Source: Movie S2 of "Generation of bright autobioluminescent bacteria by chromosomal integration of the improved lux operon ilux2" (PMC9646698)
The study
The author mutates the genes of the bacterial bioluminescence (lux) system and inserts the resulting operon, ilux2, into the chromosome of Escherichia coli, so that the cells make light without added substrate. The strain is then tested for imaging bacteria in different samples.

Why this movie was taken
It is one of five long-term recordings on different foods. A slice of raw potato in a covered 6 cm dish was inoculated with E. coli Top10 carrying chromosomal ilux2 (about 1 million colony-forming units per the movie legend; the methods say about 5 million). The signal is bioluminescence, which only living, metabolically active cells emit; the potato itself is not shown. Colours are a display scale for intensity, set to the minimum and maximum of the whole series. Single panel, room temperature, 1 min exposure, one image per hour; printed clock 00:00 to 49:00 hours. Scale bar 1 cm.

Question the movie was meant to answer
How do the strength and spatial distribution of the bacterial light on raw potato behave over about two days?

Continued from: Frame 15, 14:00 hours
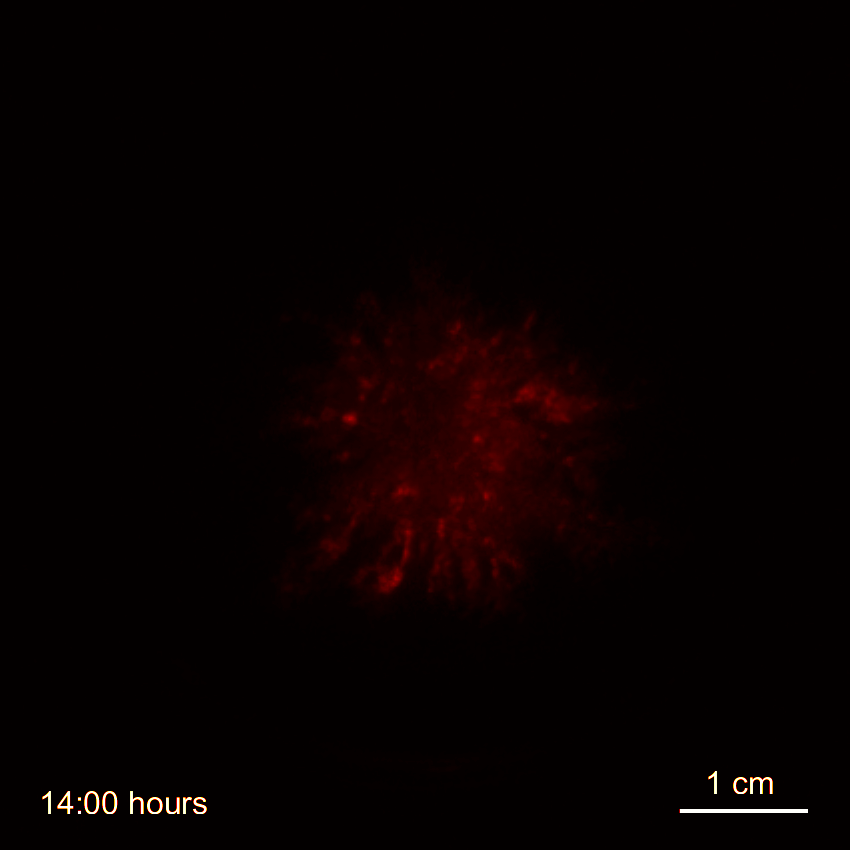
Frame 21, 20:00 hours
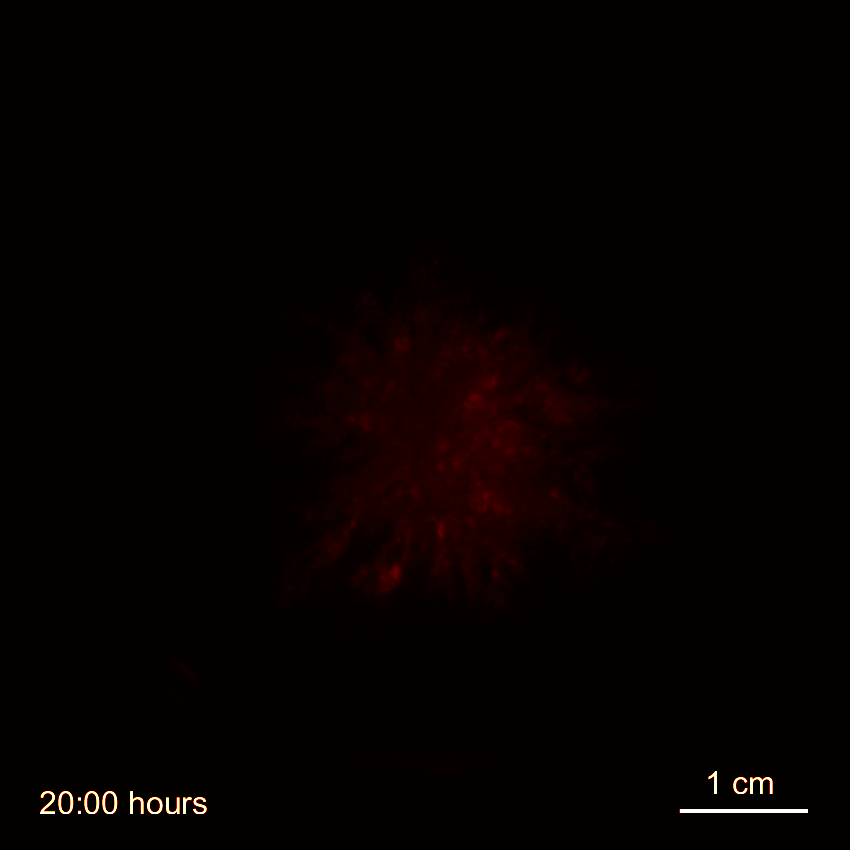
The bacteria are settling from steep decline into a low, slowly falling glow. Most of the loss comes by about 17:00, when total light is about 15% of its peak; over the next three hours it falls only about a tenth. This slowing is expected if cells have used up easy substrates and now live on slow resupply from the tuber or on recycled products such as excreted acetate. Living, metabolically active cells remain across the patch.

Brief local bursts continue above this glow. Two pockets in the formerly brightest finger flare at 15:00 and are dim by 17:00; the bright spot on the opposite flank fades by 16:00; the isolated strand's outer pocket and an interior site near that finger flare at 19:00, roughly doubling, then weaken. Such uncoordinated pulses suggest transient local oxygen or sap rather than regrowth. Interior cells on the brightest finger's side now match or exceed most of the margin, so the early crowding pattern has largely gone. Faint doubled streaks outside the patch lie along the dish wall and are most likely scattered light, not a second colony.

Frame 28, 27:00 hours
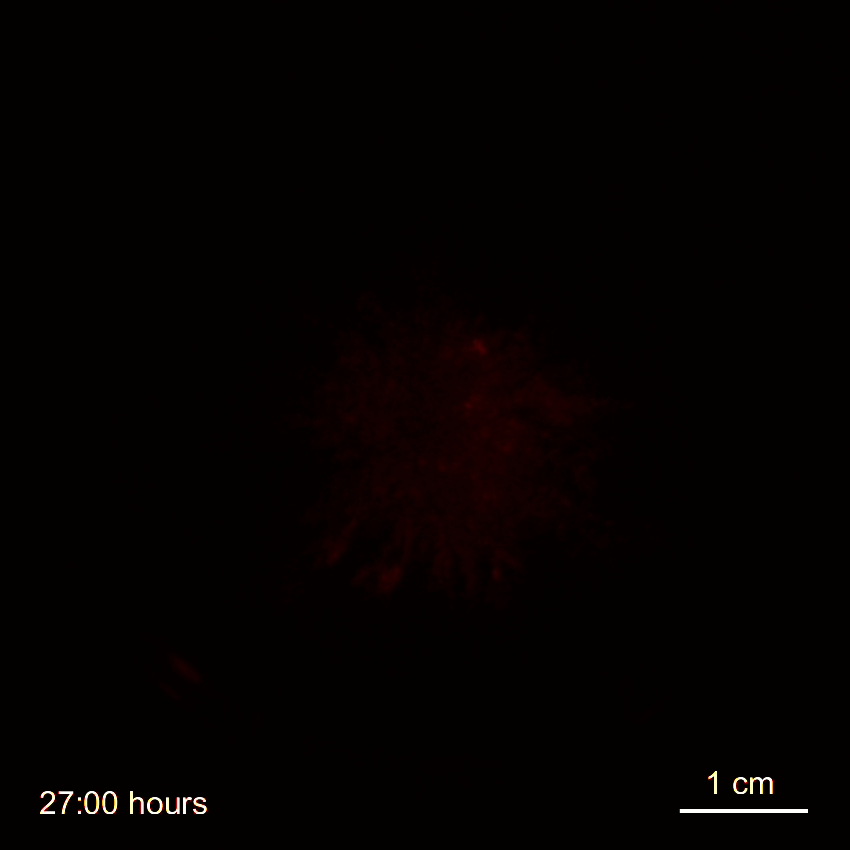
The bacteria's decline speeds up again after the slow phase: total light falls by about 4% per hour before 20:00 but by about 10% per hour by 24:00–27:00. It passes its starting level near 25:00. The fading is general, and the interior on the formerly brightest finger's side keeps its relative lead while dimming with the rest. Shrinking supplies of substrate or oxygen would lower reduced flavin and aldehyde in living cells, perhaps as a second food source such as acetate also runs out; cell death or loss of luciferase may now add to this, and light cannot tell them apart.

Brief local activity continues: a site on the formerly leading flank flares at 21:00 and is back to background an hour later, the isolated strand's outer pocket surges again from 22:00 to a peak at 23:00 and then fades, and a pocket inside the upper fringe flares at 26:00. The strand's pocket had flared at 19:00 too, so the same cells can light up repeatedly. They have retained the machinery to respond, probably to momentary local supply.

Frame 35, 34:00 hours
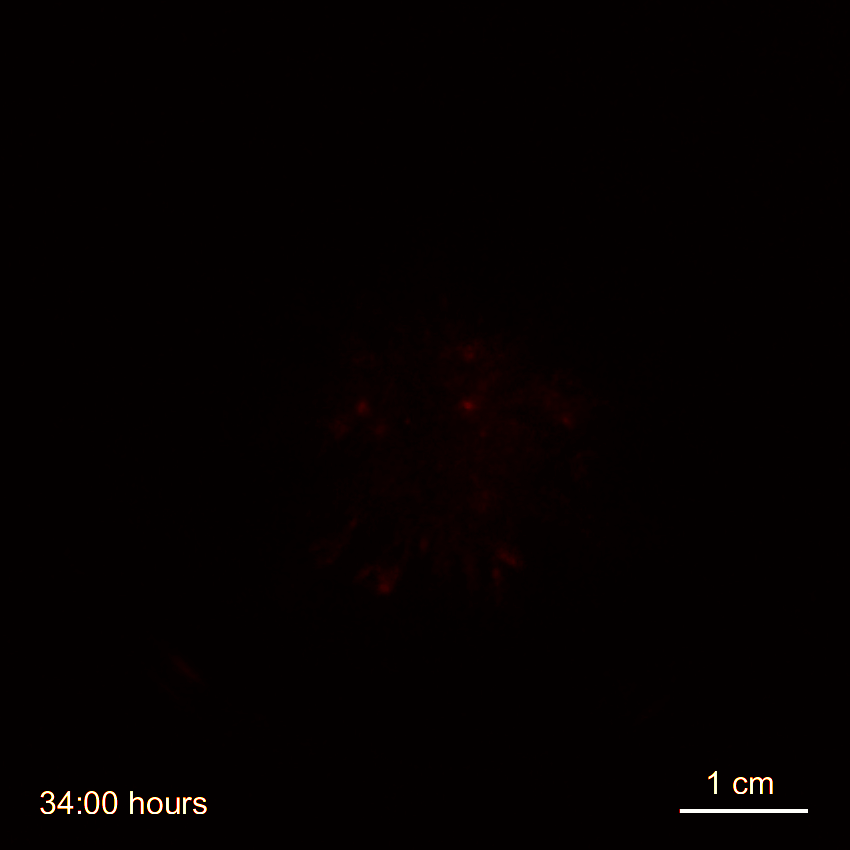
The bacterial population is separating into a fading majority and a few active microcolonies. Diffuse emission falls steadily, by roughly a tenth each hour with no sudden step, and has about halved by 34:00. Most cells are therefore gradually running short of reducing power or aldehyde, losing luciferase or dying.

Brief flares continue: one interior site rises at 27:00, peaks at 28:00 and is dim by 30:00, and one fringe strand flares at 31:00–32:00. Other foci last longer. An interior spot holds its light from 27:00 to 32:00 while its surroundings fade, then brightens to a peak at 34:00. The outermost cells of the isolated strand's pocket, the site of the 19:00 and 23:00 flares, strengthen from 30:00 to a peak at 33:00 and stay lit. Such durations exceed momentary oxygen access and leave time for some division, though steady emission needs only steady supply. Survivors may be feeding on material released by dying neighbours or softening tuber tissue, with less competition for oxygen.

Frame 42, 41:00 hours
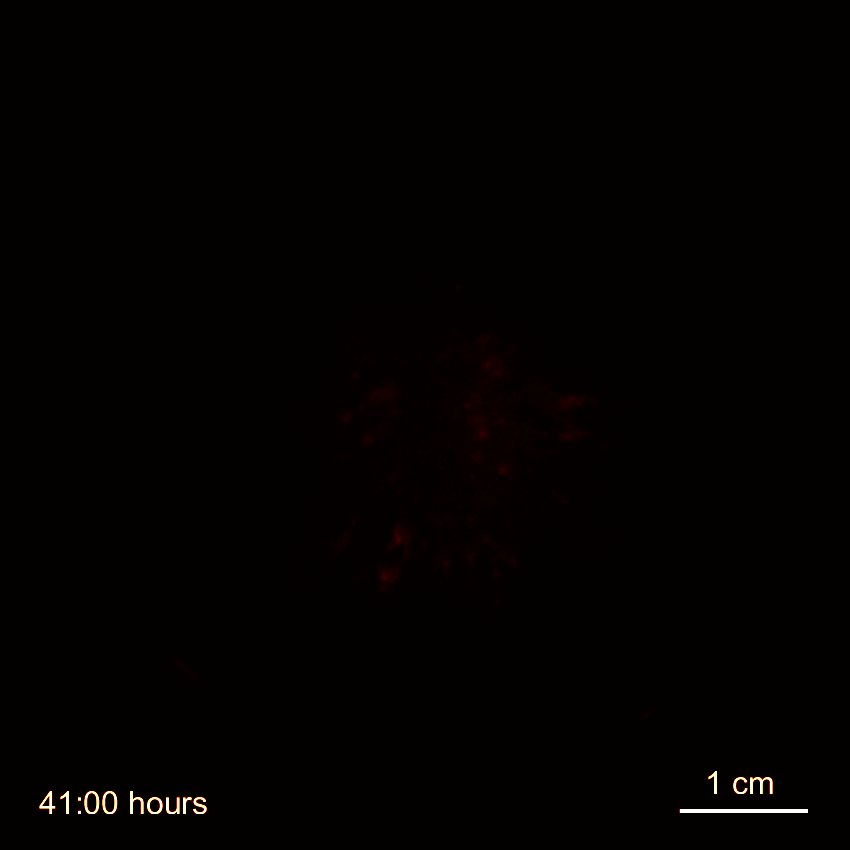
The bacteria are running on a shrinking reserve, and different microcolonies take turns being active. Diffuse light keeps falling, leaving dark gaps between foci by 41:00, probably through loss of reducing power, aldehyde or luciferase, or through death. The long-lived interior spot halves from its 34:00 peak by 36:00 and no longer stands out after 38:00, so even the more durable foci do not form a permanently active minority.

Replacement foci appear at scattered sites: two neighbouring pockets near the tip of the formerly brightest finger flare at 38:00–39:00 and weaken, a pocket on the opposite flank peaks around 39:00–40:00, and small interior points light up by 40:00–41:00. This turnover, without visible travel between sites, fits dim but living cells switched on by brief local oxygen or sap.

The outer pocket of the isolated strand is the most durable: it weakens at 38:00, rebounds to a peak at 40:00, then dims, while cells just inward along the same strand strengthen. This is at least its fourth rise since 19:00, so that area may have a better or recurrent supply, perhaps from softening tuber.

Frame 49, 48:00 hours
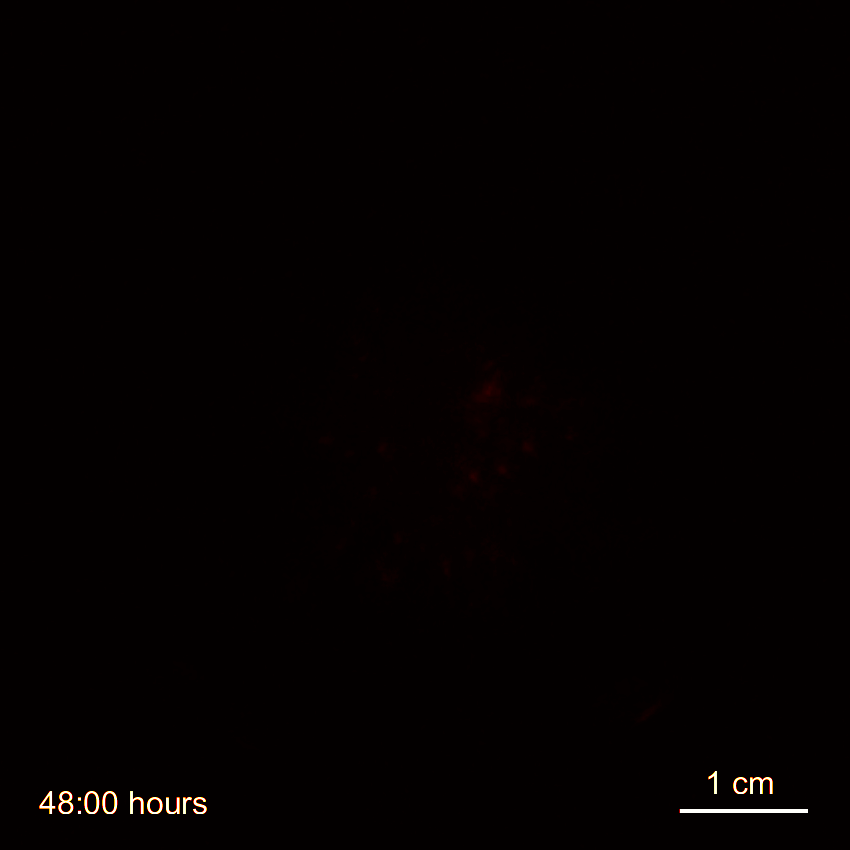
The bacteria are still losing metabolic output, and the remaining activity is retreating from the margin into part of the interior. The isolated strand's outer pocket has been fading since 40:00; the cells just inward of it last rise at 42:00 and then fade too, so the better supply there was temporary. Interior cells on the formerly brightest finger's side strengthen around 43:00–44:00 and keep a weak glow to 48:00, taking a growing share of the total. This reverses the early pattern: the margin may have dried or run out of sap, while the interior probably stays wetter, with fewer active competitors for oxygen.

Microcolonies still take turns, one peaking at 44:00 and another, nearer the centre, at 46:00. By 47:00–48:00 the lead has passed to a third cluster a few millimetres away. Each stays where it lit up, so activity moves between fixed groups of cells, not with travelling ones. Some cells remain alive; the dark ones may be dead or merely starved.

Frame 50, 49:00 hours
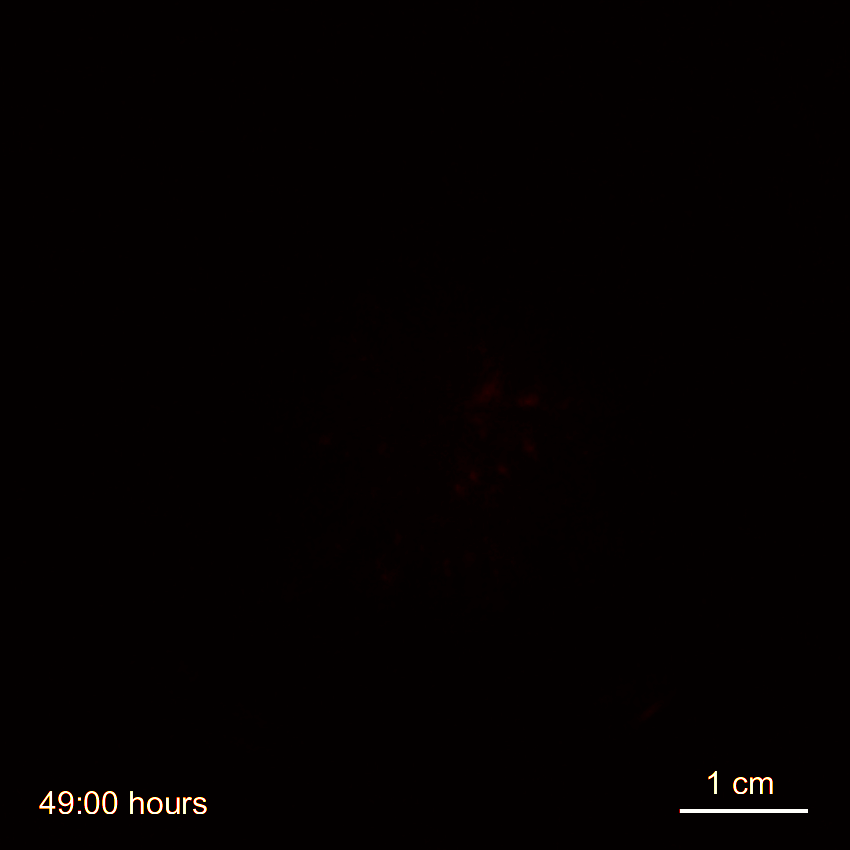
The bacteria end the recording alive in places but close to the detection floor, with little net change in this hour. The same interior neighbourhood stays active: its leading cluster weakens slightly, while a pocket a few millimetres toward the margin and another nearer the centre brighten. At this low light such small steps are near the flicker, but they fit the turn-taking among fixed microcolonies seen since about 13:00. Most sites on the opposite flank fade a little further.

Over two days, then, the population gained light about tenfold in eight hours, probably by growth plus more light per cell, dimmed first where it was densest, and then declined into scattered, intermittent foci without visible spread. Local limits of oxygen, leucine or sugar probably drove the early dimming, with drying, wound phenolics and death possible later. Only oxygen measurements and plate counts could separate starved living cells from dead ones.

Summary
E. coli* on the cut potato makes light from oxygen, reduced flavin and aldehyde, so emission reports cell number times metabolic activity. The potato probably feeds the cells through leaked sap. From 00:00 to 06:00 the population brightened ever faster and nearly uniformly in place, probably by growth plus more light per cell; its apparent fringe extension is sparse cells becoming detectable, since the outline relative to brightness did not move. At 07:00 the crowded centre stalled, while most of the fringe kept gaining until 08:00 and an isolated marginal strand until 09:00. Most cells were dimming by 09:00–10:00, and the strand collapsed by 12:00. This order suggests a local shortage of oxygen, leucine or sugar, or acid build-up. Light fell steeply until about 17:00, slowed until about 20:00, then declined by about a tenth or less per hour. From about 13:00, fixed microcolonies flared for an hour to several hours in turn, so some dim cells were alive and able to respond. By 49:00 a few weak interior foci remained. Light alone cannot tell starved cells from dead ones.

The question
On the display scale the bacterial light rises about tenfold, peaks at 08:00, and declines for the remaining forty hours, passing its starting level at about 25:00 and ending near 15% of it, close to the detection floor, at 49:00. Its distribution changes from a faintly textured, radiating patch brightest in the centre (00:00–06:00) to one with a dimmer centre (07:00–08:00), then to bright marginal strands (09:00–11:00), and finally to scattered interior foci (49:00). The early footprint is kept; no migration is visible, and faint streaks outside the patch are most likely light on the dish wall. The movie answers the descriptive question clearly for this one slice, in relative units only, with the faintest late light probably lost below the display minimum. It does not establish the cause, viability or repeatability.

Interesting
First, the dense centre dims before the strands. This could mean self-inflicted local depletion, most likely of oxygen; I am fairly sure of the pattern, less of the cause. Oxygen microelectrodes, lower inocula, and added leucine, sugar or buffer would separate the options.

Second, fixed microcolonies flare out of step from about 13:00, some within an hour, and one pocket at the strand's end rises at least four times (peaks at 19:00, 23:00, 33:00 and 40:00). Dim living cells may be responding to brief oxygen or sap supply. I am confident that flares occur, moderately that they are metabolic. Imaging every few minutes with a constitutive fluorescent protein as a cell-number reference, while pulsing air or sap, would test this.

Third, late activity persists in one interior region after the margin has faded. Moister or softening tissue may sustain survivors there; I am unsure, since this is one slice. Replicate slices at controlled humidity, with plate counts from interior and margin, would show whether survival or only light output differs.

